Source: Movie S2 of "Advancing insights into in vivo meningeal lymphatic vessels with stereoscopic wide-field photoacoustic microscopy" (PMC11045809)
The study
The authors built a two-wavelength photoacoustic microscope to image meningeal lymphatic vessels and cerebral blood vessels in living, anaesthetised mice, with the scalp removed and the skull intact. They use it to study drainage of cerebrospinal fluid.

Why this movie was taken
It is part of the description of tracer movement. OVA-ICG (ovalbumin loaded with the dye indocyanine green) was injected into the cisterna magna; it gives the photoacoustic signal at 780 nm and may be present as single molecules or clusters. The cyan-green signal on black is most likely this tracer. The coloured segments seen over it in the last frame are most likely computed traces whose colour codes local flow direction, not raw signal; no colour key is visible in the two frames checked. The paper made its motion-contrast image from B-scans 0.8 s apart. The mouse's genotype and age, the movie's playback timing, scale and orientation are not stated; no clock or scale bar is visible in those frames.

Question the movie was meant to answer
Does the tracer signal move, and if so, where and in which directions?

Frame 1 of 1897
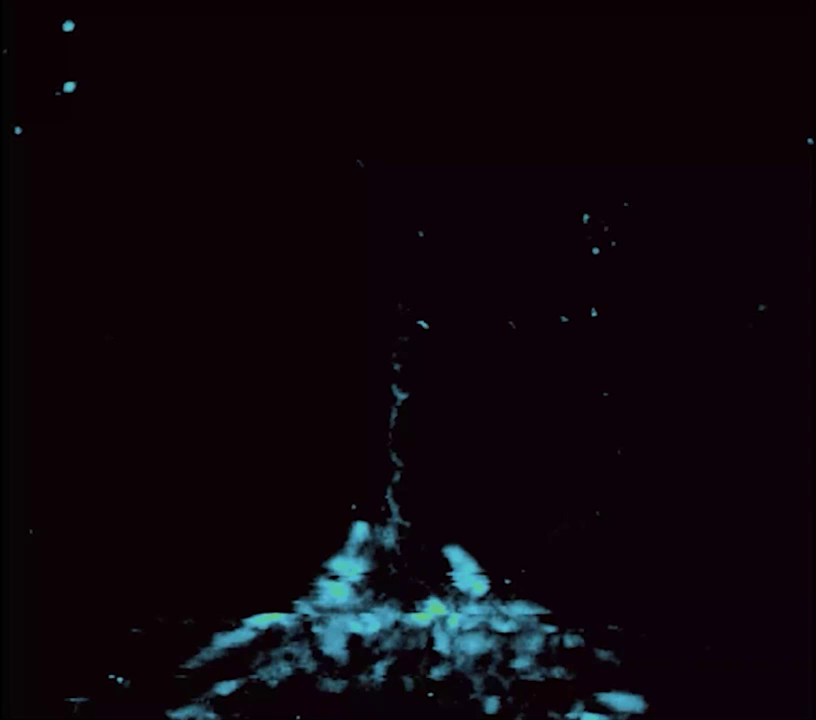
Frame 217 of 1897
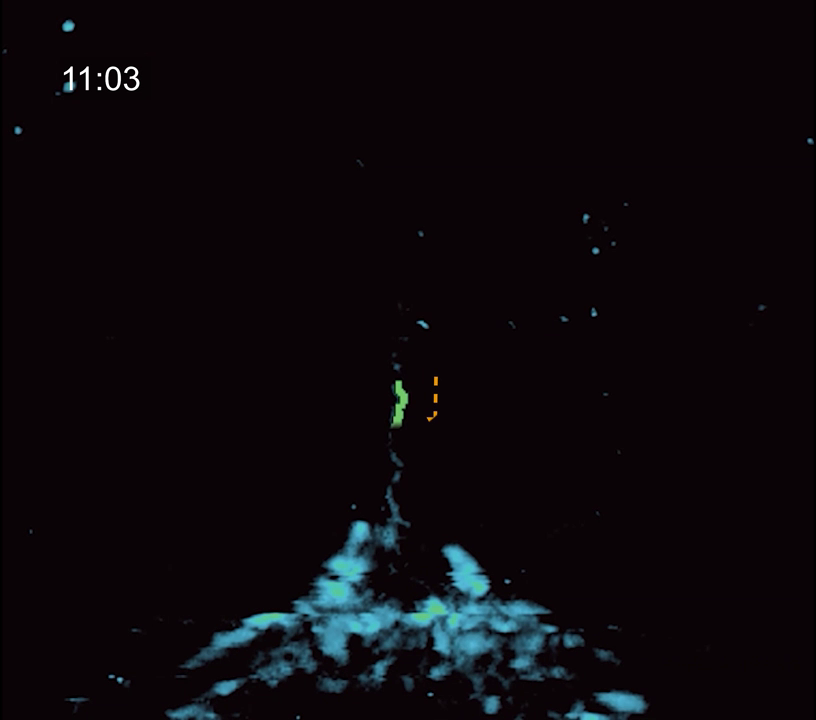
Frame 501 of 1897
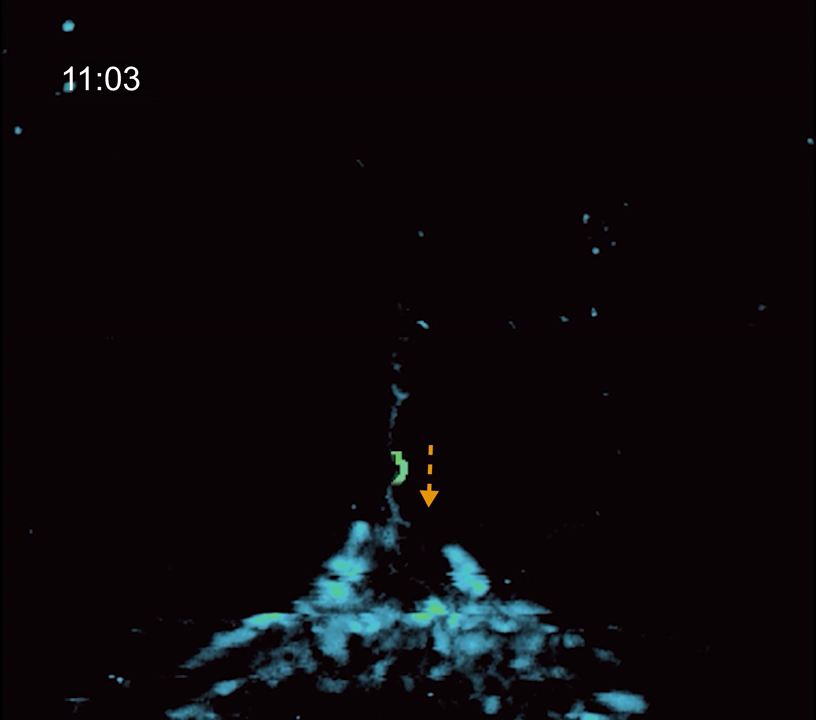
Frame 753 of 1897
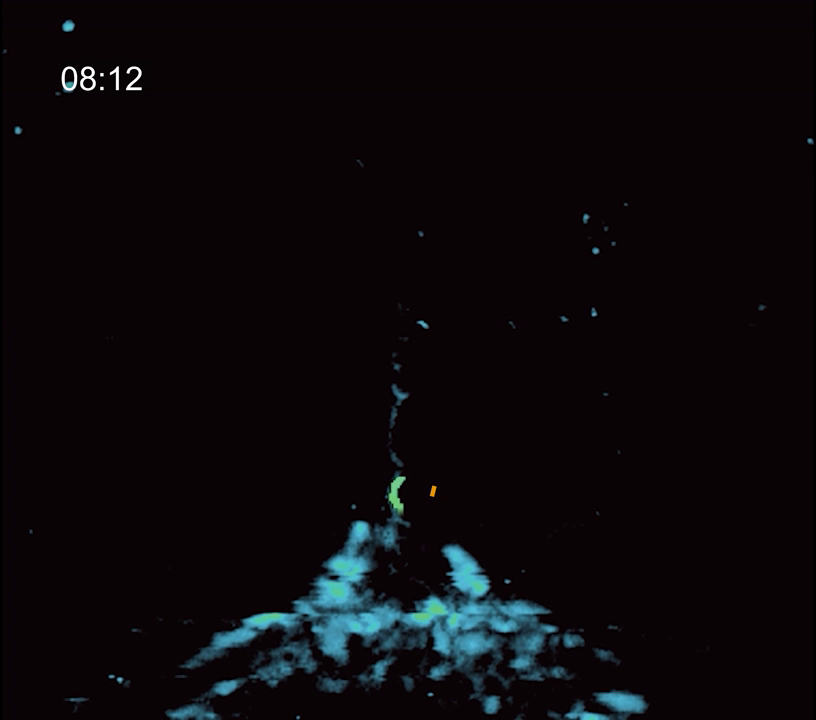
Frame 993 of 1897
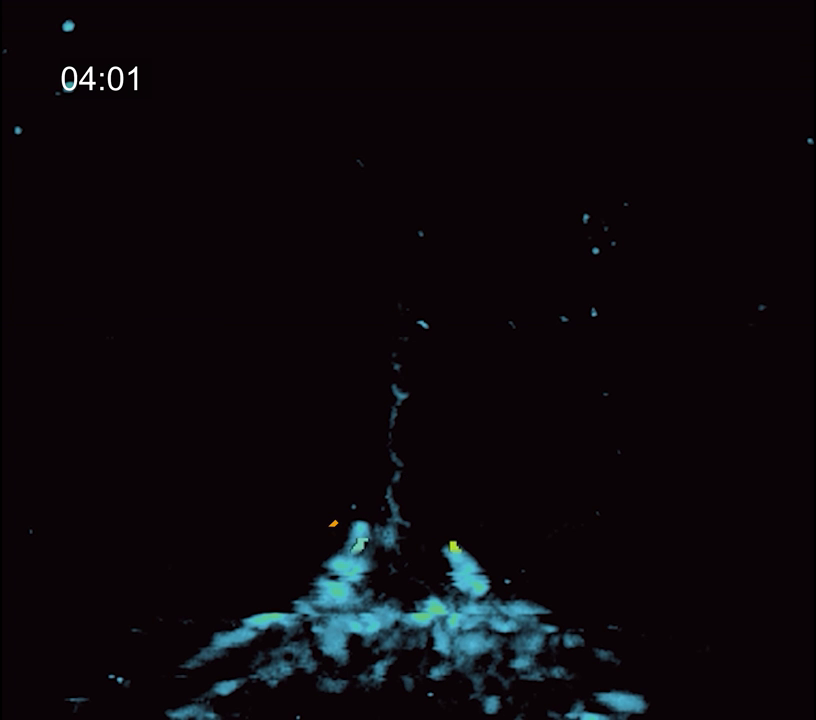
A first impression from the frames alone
Midline tracer is marked as moving toward the region already richest in tracer. Seen: completed arrows beside successive midline stretches point backward (frames 258, 501, 825), from a thin, faint strand toward the dense posterior signal. Inference: diffusion from a cisterna magna depot would favour net spread the other way, so the marked direction implies bulk flow, with tracer entering farther forward after an earlier trip through CSF. Established knowledge: sinus blood also runs backward, while human MRI reported lymph beside this sinus running forward (PMC10224581). The movie therefore shows either a species or anaesthesia difference in dural lymph flow, or tracer in venous or perivenous fluid.

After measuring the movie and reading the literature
Backward tracer "flow" here is a video wipe
The movie marks tracer beside the midline brain sinus as moving backward, but the tracer picture never changes and the coloured marks are revealed by a soft-edged top-to-bottom wipe, so the movie itself does not show which way the fluid flows.

The first reader correctly saw what is drawn. In 3 of 3 midline clips a green trace grows from front to back beside an arrow. The source paper prints the same overlays in Fig. 5k and says the direction agrees with earlier work. The backward direction is thus the authors' own claim.

The tests that would settle it cannot be run here: raw B-scans, a reversed scan and a dead-animal scan are all missing. What can be asked is whether this movie shows flow.

It does not. The tracer picture is unchanged in 7 of 7 frames checked between overlays, and the same pixel test readily detects the overlays. The growth is an editing effect: in 6 of 6 clips and 24 of 24 sampled rows, the trace fades in smoothly over 16-28 frames, and the front creeps through 32-40 positions where 20 scan steps would give 20 jumps. Where several traces are on screen, they are uncovered on nearly one row in 4 of 4 clips, although single traces lag by up to about 10 pixels. This is a soft-edged wipe over finished artwork. The speed and progress of the green front carry no biology.

A wipe could still illustrate a genuine result, so the method matters. The microscope raster-scans a mouse for about 12 minutes per volume, and the authors call it too slow for real-time recording. Direction came from signal centres in the first and last of 20 consecutive B-scans, as arctan(dx/dy). If those B-scans lie side by side in the brain, which I infer and could not verify, a still, slanted vessel would return the same angle as moving tracer. The colour key covers only -45 to 45 degrees, so the opposite heading has no code.

Partial support: overlay colour has the sign of stroke slant in 29 of 37 fragments. Against it, 8 disagree, and in the midline clips alone the relation is not significant (n=6). Stretch lengths do not match nominal stage travel. Fig. 5 orders its panels back to front while the movie runs front to back, so acquisition order is unknown. The supplement's 'quickly obtained' could mean repeated scanning. I hold the wipe at 0.95 and the scan-geometry reading at about 0.7.

Backward lymph flow in the mouse may be true, but here it is untested, and the reader's chain to bulk flow and a human-mouse difference has no first link. The human MRI study, which reports forward flow, compared both slice orders. Scanning this strand in both directions is the missing control.

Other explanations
1. The authors measured true backward lymph flow and only illustrated it with a wipe (0.2-0.25). For: they claim it and say it agrees with earlier work; a wipe does not make the direction wrong. Against: single-volume raster method, one-sided angle range, no reversed-scan control found.
2. The visible growth is a replay of successive B-scan rows (at most 0.05). For: shared rows. Against: soft fade and 32-40 small steps in place of 20 jumps.
3. Tracer in venous or perivenous fluid: cannot be tested here. Fig. 4 places midline signal over the sinus region in projection. It does not explain the wipe.
4. Species or anaesthesia difference from human MRI (about 0.02 on this evidence): needs a measured mouse direction.
5. Playback drift or intensity change causing the growth: excluded by a check.
The 'against the diffusion gradient' step is also weak: brightness in one static projection is not a concentration profile (inference).

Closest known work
Nearest, PMC11045809 (source, opened): already claims and plots the backward direction; what is left is only the criticism that the movie does not show it.
PMC10224581 (passages opened): human MRI, parasagittal lymphatic signal posterior-to-anterior, opposite to venous flow. Same site, opposite direction; human, no injected tracer; it compares ascending and descending slice order, the kind of reversal missing here.
PMC9253621 (passages opened): mouse OVA tracer and SSS/TS lymphatics in cleared heads; same anatomy, no live flow direction in the passages read.
PMC6201912 (not opened, abstract): raster scanning mixes time and position; a different cause (eye motion).
PMC4506234 and PMC6214619, sought for mouse flow direction, were not in the open collection.

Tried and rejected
My first version read the shared row as the signature of the raster scan. The fade test showed a soft-edged video wipe, so that inference was withdrawn. Colour against slant: first pass weakened by red hue wrapping (rho -0.34); corrected to -0.59; then split: 8 of 37 sign mismatches and no significant effect in the SSS clips. Fragments are not independent. Absolute speed was not used: scale is read by eye and playback is animated. Pooled TS1 and TS3 regressions in a check were contaminated by arrows and clock digits and discarded. Searches found no paper criticising this measurement.

